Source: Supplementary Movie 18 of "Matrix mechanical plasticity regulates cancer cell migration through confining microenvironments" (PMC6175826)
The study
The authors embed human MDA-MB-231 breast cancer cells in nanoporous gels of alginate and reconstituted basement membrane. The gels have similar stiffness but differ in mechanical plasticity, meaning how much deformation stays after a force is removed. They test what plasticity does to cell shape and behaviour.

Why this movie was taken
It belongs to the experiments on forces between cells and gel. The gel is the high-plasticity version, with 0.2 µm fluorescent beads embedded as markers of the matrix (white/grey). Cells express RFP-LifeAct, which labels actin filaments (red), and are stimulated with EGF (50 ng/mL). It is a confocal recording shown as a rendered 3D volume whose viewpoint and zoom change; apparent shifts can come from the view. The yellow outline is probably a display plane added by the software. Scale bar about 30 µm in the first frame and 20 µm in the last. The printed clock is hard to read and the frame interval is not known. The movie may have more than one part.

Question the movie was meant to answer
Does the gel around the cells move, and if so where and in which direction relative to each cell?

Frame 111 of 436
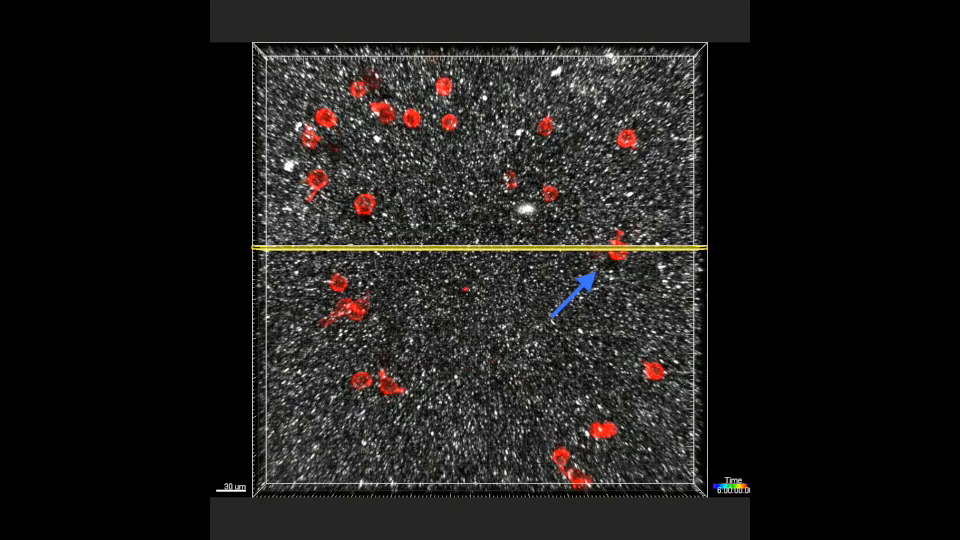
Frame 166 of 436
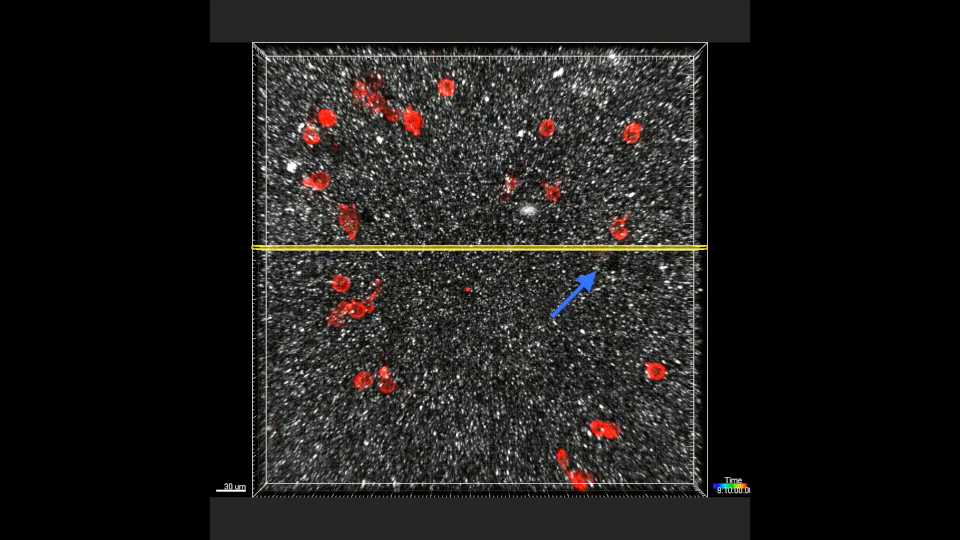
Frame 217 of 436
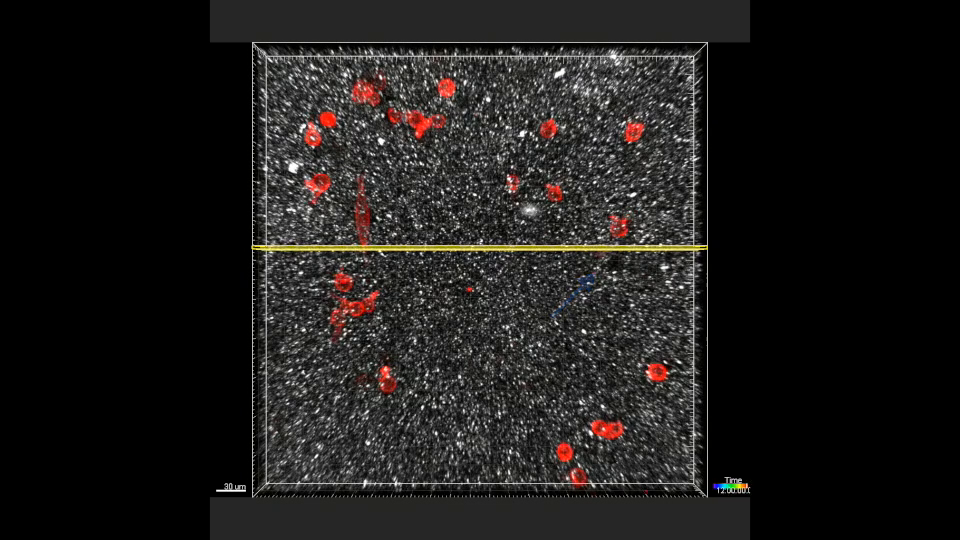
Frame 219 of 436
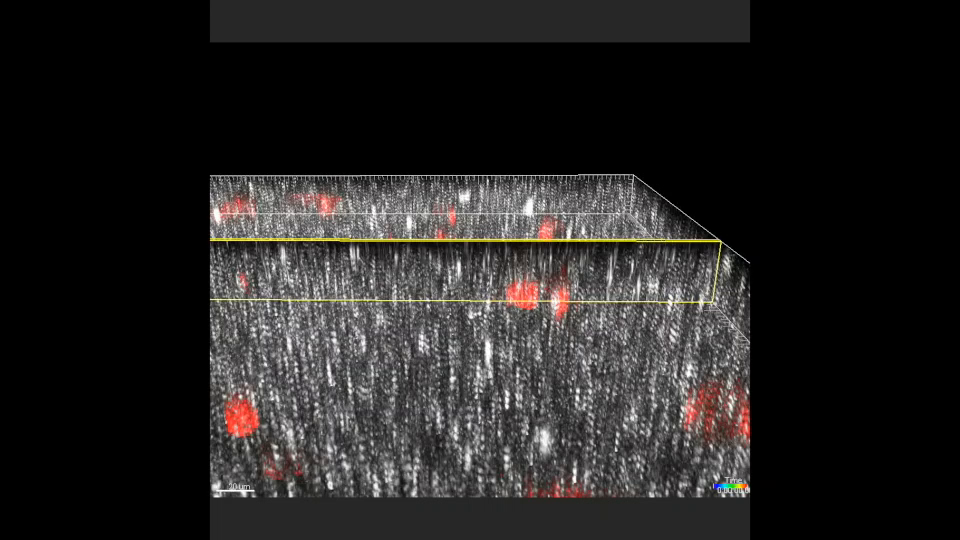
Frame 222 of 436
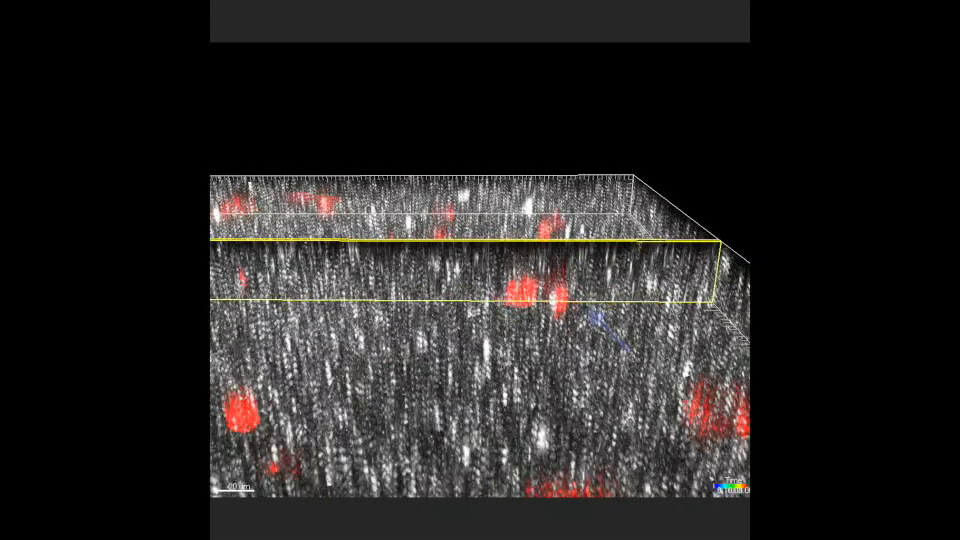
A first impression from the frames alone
One cell lengthens into a spindle while drawing gel inward at both poles. Beads beyond both tips move toward the cell along its axis (about 5–7 µm nearest the tips), while beads at its sides barely move. The tips extend outward over the same period, so protrusion and traction run together instead of in alternation. No other cell in view does this at comparable size, although all share the same gel and EGF. Contractile dipoles are known from collagen. In a nanoporous, largely non-fibrous gel that can yield, the size of this one is notable. Actomyosin and integrins as the cause are inferred.

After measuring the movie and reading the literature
A stretching cancer cell pulls gel inward
In 1 of 17 cells measured in one movie, a breast cancer cell lengthens into a spindle while the soft gel beyond both of its tips is drawn a few micrometres towards it, a pull already known for elongated cells and already plotted in the source paper for a cell with one protrusion.

The limits come first. This is one cell of 17 measured, in the only movie with beads. There is no inhibitor, no raw 3D data and no relaxation at the end, so the cause and the permanence of the deformation are untested.

What is seen is real. A cell that has rounded up beside the dark void left by its earlier movement turns and becomes a long spindle during the last three hours of the top view. The gel beyond both ends comes towards it. Beads followed singly from frame 173 to 217 move a median 2.0 px inward above and 1.8 px below; those at the sides and in a remote area move 0-0.2 px along that axis. One pixel is about one micrometre. The reader's 5-7 um fits four beads at the lower tip only; upper-tip beads range from 1.1 to 4.8.

The field is local and opposite at the two poles, unlike drift or perspective. Some measurements are less tidy. Summed step-to-step tracking gave less motion and some at the left side. Matching at the lower tip is weak. An unsupervised scan placed its best centre between the spindle and the cluster of cells below, with the spindle second. The cluster may therefore add to the lower pull, although gel beneath it also rises towards the spindle and the upper pole moves without it.

The cell lengthens for some 30-40 min before the gel moves; after that, extension and pull overlap for about an hour and a half, and the beads creep on once the tips nearly stop. Alternation faster than ten minutes cannot be excluded. None of the 16 other cells reaches a third of this dipole in the same window. One other long cell shows faint outward motion at its ends as it rounds up, as if releasing an earlier pull (weak).

The likely explanation is ordinary: an elongating, adherent cell contracts its surroundings along its axis. Elongated MDA-MB-231 cells do this in collagen. In this very gel, the source paper says protrusions apply protrusive and contractile forces, and Fig. 4b plots beads converging on a cell while its protrusion lengthens. Blebbistatin lowers bead displacement there, which supports actomyosin only by inference.

What is left as new is a single two-ended, longer-lasting example. Some beads exceed the paper's 3 um maximum, but over hours instead of its 30-50 min maps, so size alone is not a fair comparison.

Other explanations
1. Drift, focus or perspective: would be uniform or image-centred. The field is local and opposite at the two poles, and the remote control is zero. True z motion could not be tested in the rendering. About 0.03.
2. The cell cluster below (y about 308) pulls or pushes at the lower pole. For: the lower motion is larger, and the top scan score lies between the two. Against: gel beneath the cluster also moves up towards the spindle, and the upper pole moves at the same time. As sole cause 0.05; as a contributor to the lower values 0.3.
3. Gel refilling the dark void left by the cell: the void is to the right, the motion is vertical and starts after elongation. About 0.05.
4. Rearward actin flow in the growing tips drags gel, without whole-body contraction: same dipole, not separable here. About 0.15-0.2.

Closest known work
Nearest: PMC6175826 (source; opened at passages and figures): same cells, same gel, inward dipole during extension of one protrusion (Fig. 4b). Differs: one-sided, 30 min, about 1 um.
PMC3316584 (opened at passages): elongated invasive cells including MDA-MB-231 in collagen, large displacements at the poles and small near the centre. Differs: collagen.
PMC4909212 (opened at passages): elongated MDA-MB-231 cells in collagen contract more strongly with a dipole pattern; rounded cells weaker and more isotropic. Differs: collagen, before/after actin disruption instead of during spreading.
Not openable: PMC3056435 and PMC3033302; leads only.
Left as new: one two-ended example in the plastic gel, followed while it forms, with four beads moving about 5-7 um.

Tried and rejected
Summed step-to-step correlation gave smaller motion, and partly a different one, from direct matching; single-bead tracking sided with the latter. Vectors on the blue arrow, yellow line, fading white blob and box edges are display artefacts. A check failed; checks returned nothing and were rerun smaller. My first draft said five of the six lower-tip beads moved 4.7-6.8 px; the output shows four of the nearest five. It also gave 3-5 px for upper-tip beads; they range 1.1-4.8. Both corrected. Part 2 zooms on the blue-arrow cell and was not used as a second view of the spindle.

